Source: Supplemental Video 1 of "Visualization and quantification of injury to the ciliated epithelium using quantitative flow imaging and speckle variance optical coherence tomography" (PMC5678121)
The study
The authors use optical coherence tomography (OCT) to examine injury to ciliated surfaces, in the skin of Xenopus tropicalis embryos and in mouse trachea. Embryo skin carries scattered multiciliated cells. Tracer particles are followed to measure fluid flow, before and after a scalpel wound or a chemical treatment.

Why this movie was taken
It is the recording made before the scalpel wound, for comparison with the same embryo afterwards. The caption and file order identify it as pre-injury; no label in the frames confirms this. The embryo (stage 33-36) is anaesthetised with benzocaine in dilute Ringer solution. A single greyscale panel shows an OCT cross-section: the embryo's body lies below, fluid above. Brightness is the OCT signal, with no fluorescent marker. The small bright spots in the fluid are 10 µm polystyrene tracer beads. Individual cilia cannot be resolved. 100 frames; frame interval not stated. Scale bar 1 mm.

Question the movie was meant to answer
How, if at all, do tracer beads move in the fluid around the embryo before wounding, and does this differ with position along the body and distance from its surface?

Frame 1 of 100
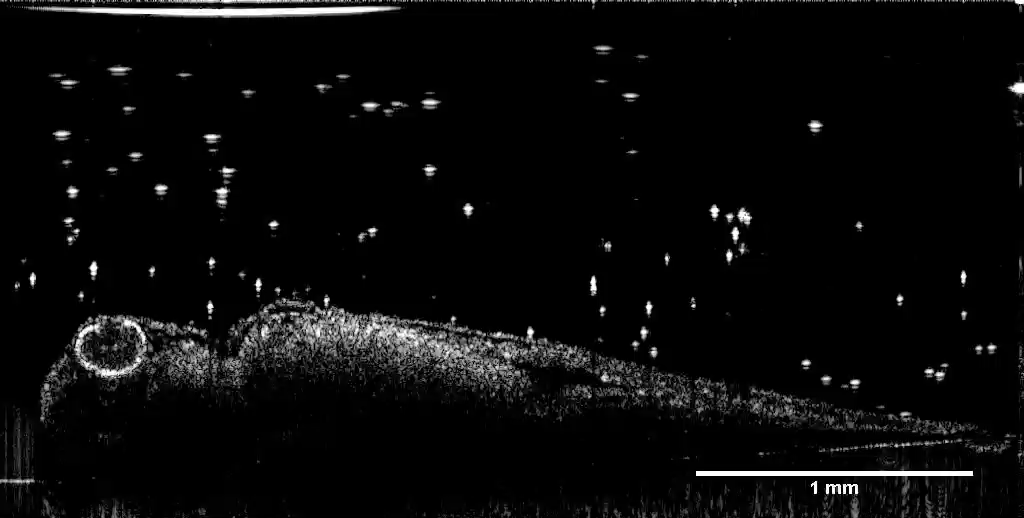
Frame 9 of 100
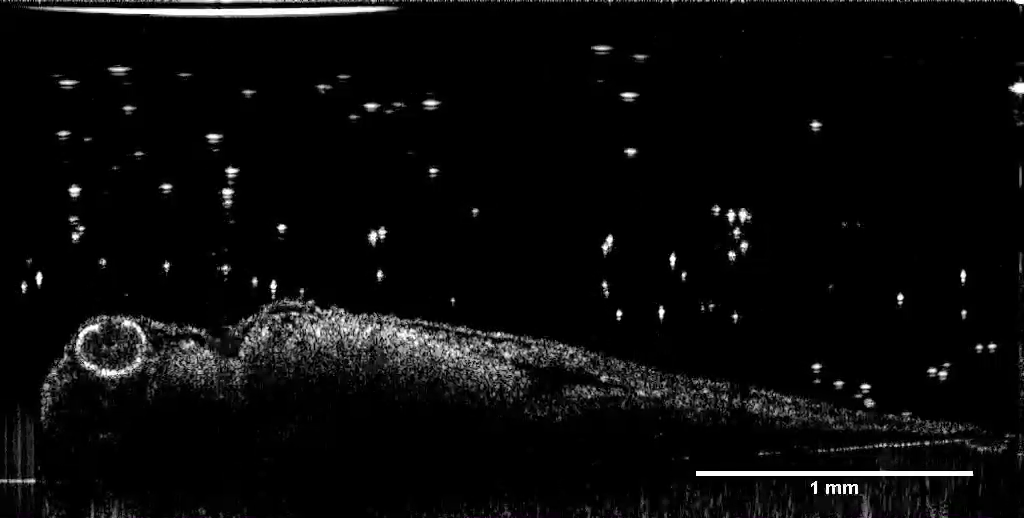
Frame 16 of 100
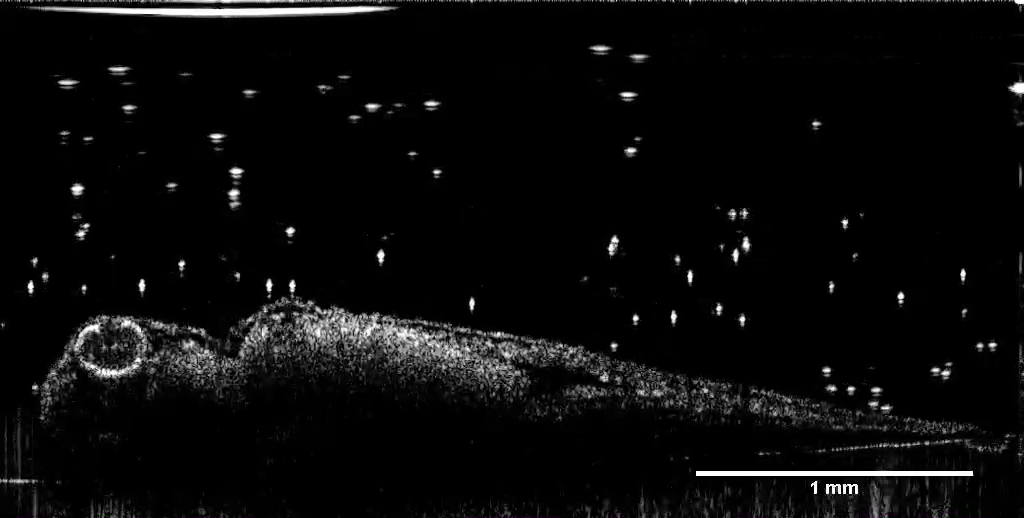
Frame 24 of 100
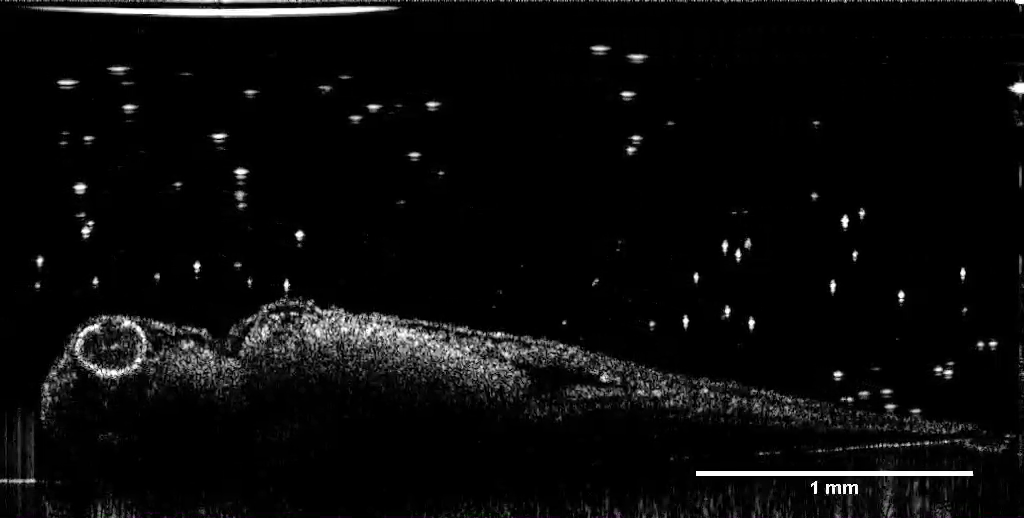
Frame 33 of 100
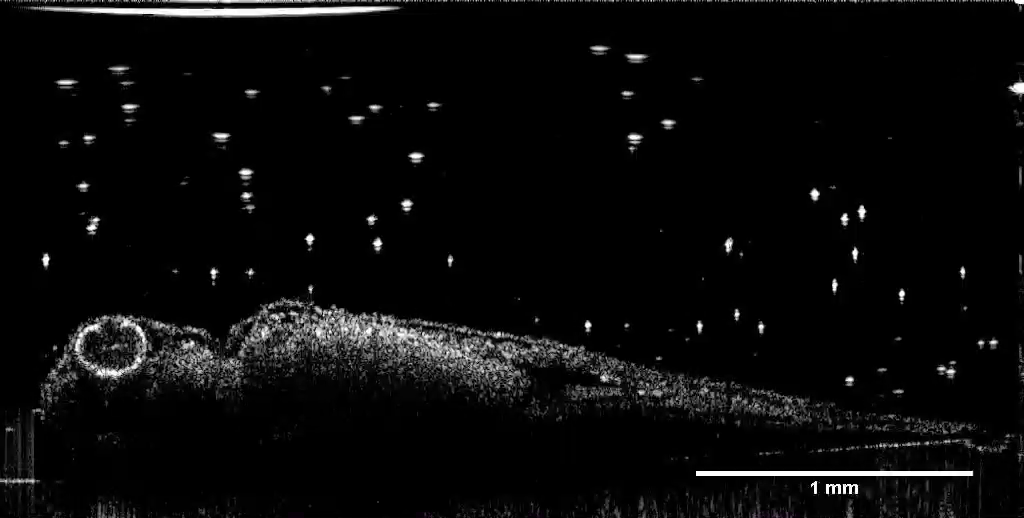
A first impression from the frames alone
Vertical flow changes sign above the notch: fluid rises over the whole head and sinks over the trunk front. In the frames, long-lived beads over the head climb throughout. The close pair above the eye rises roughly 100-120 µm while drifting about 200 µm tailward, and the slow beads far above the head also creep up by about 20-25 µm. A bead farther back climbs over the rear of the head and then levels out. Just tailward, three beads that begin almost stacked above the notch all sink, the lowest most (about 115 µm) and the highest least (about 40 µm). They sink even where the trunk skin beneath slopes up to the crest, so they are not following the contour. The notes describe arching near the skin, but not a switch reaching several hundred micrometres up. Settling cannot explain beads rising and sinking side by side. In low-Reynolds-number flow, a single tailward pump on a floor should draw upstream fluid down toward it, so rising over the head is not the simplest expectation. One inference is that the head and trunk act as two coupled pumps: the head stream loses drive toward the notch and lifts, while the stronger trunk stream draws fluid down. Head shape, sideways convergence or convection could also contribute.

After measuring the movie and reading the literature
Water lifts off the head, sinks behind it
In this recording, water driven tailward by a frog embryo's skin cilia climbs over the head up to about 0.7 mm above the skin and sinks over the front of the trunk, and a simple flow model matches this only if little drive reaches the fluid from the hollow behind the eye.

Frog embryo skin drives water from head to tail. Does its vertical flow also change sign?

What is seen. In this movie it does. At 0.25-0.75 mm above the skin, 9 of 9 tracks over the head rise. Over the notch and front trunk 9 of 13 clearly sink and 1 clearly rises. One bead climbs 145 µm; three stacked beads sink 37, 82 and 105 µm. The switch lies over the rear of the head and the notch. Beads above about 0.83 mm over the head do not rise. In the one deciliated movie distant beads merely settle, about 11 µm per 100 frames.

What failed. The wounded embryo should have been the strongest test of cause. There, high beads turn down only behind the wound, and the model puts the break in drive at x = 390, near the wound at about 386. But this fit is no better than chance (p 0.19-0.40). It is suggestive only.

The model test. A three-dimensional Stokes model with uniform tailward drive predicts speeds along the body well, but not vertical flow in the main movie. The first reader's weak head and strong trunk also fails. A break in drive, moved along the body without reference to anatomy, fits best just behind the eye (x = 190, r 0.81) and gets the sign right for 27 of 31 high beads, against 15 of 31 for uniform drive. No shuffle did as well. In the second embryo the best break again falls in the hollow behind the head (r 0.83 against 0.44), though sign agreement barely improves (31 against 30 of 37), because body slope already predicts sinking there.

What is untested. The model says drive is missing, not why. Fig. 2e shows a cilia-poor patch behind the eye, but it is narrower (about 0.12 mm) than the model's gap (0.3-0.5 mm), the second embryo shows no clear patch, and speckle variability in the section does not dip there. Half-strength loss suffices only if fluid bridges the notch. Sheltering of cilia in the hollow is therefore a fair alternative. Flow across the section and the fluid ceiling are unknown, and the fit varies with mesh, gap width and lid.

What is new. The source paper plots the arch (Fig. 2a, 2c) but does not discuss vertical flow. Fluid leaving where surface drive drops and returning where it resumes is expected Stokes behaviour (established knowledge). The case in these two embryos appears new among papers I could open; one earlier flow paper was unavailable. Deciding tests: parallel sections with three-component flow, a registered cilia map as model input, and wounds at chosen sites.

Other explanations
1. Uniform drive plus body shape: 20%. Against: fails in the main movie. For: movie 5 r 0.44 and 30 of 37 signs; notch-filled outline in the main movie r 0.43 over all beads, but only 0.01 for high beads.
2. Out-of-plane flow from oblique strokes on an embryo lying on its side: 15%. Untestable in one section; it could also mimic a gap.
3. The reader's weak head and stronger trunk: 5%. r -0.20; trunk alone 0.13. Fits prefer a stronger front.
4. Convection, settling or drift: about 3%. Distant beads in one deciliated movie only settle.
5. Tracking or compression artefact: 1%. The arch is plain in raw projections and Fig. 2a.

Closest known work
PMC5678121 (source, opened) is nearest: same data plotted, vertical flow not discussed. New here: the counts, the model test, and the localisation of missing drive. PMC7616087 (passages opened): Xenopus epidermal multiciliated cells as point forces near a wall, homogeneous anterior-posterior flow; same physics and tissue at cell scale, no whole-body vertical switch in the passages read. PMC12271446 (keyword passages only): cites Jonas et al. 2011, PMC3130586, which is not in the open collection, so the main precedent is unread. PMC7200650 (abstract only): coral ciliary vortices, another animal.

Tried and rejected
Speckle variability in the section as a cilia map: confounded, no dip. Free seven-zone fits: need reversed drive at the notch, overfit. Head-only, trunk-only and weak-head models: fail. Half-strength gap on the real outline: poor. Doubled head drive improved the main-movie fit (r 0.71, about 30 of 31 high beads by sign) but was chosen after seeing the data, so it is not used as a test. The wound as an independent test: not significant. First tracking run crashed on saving.

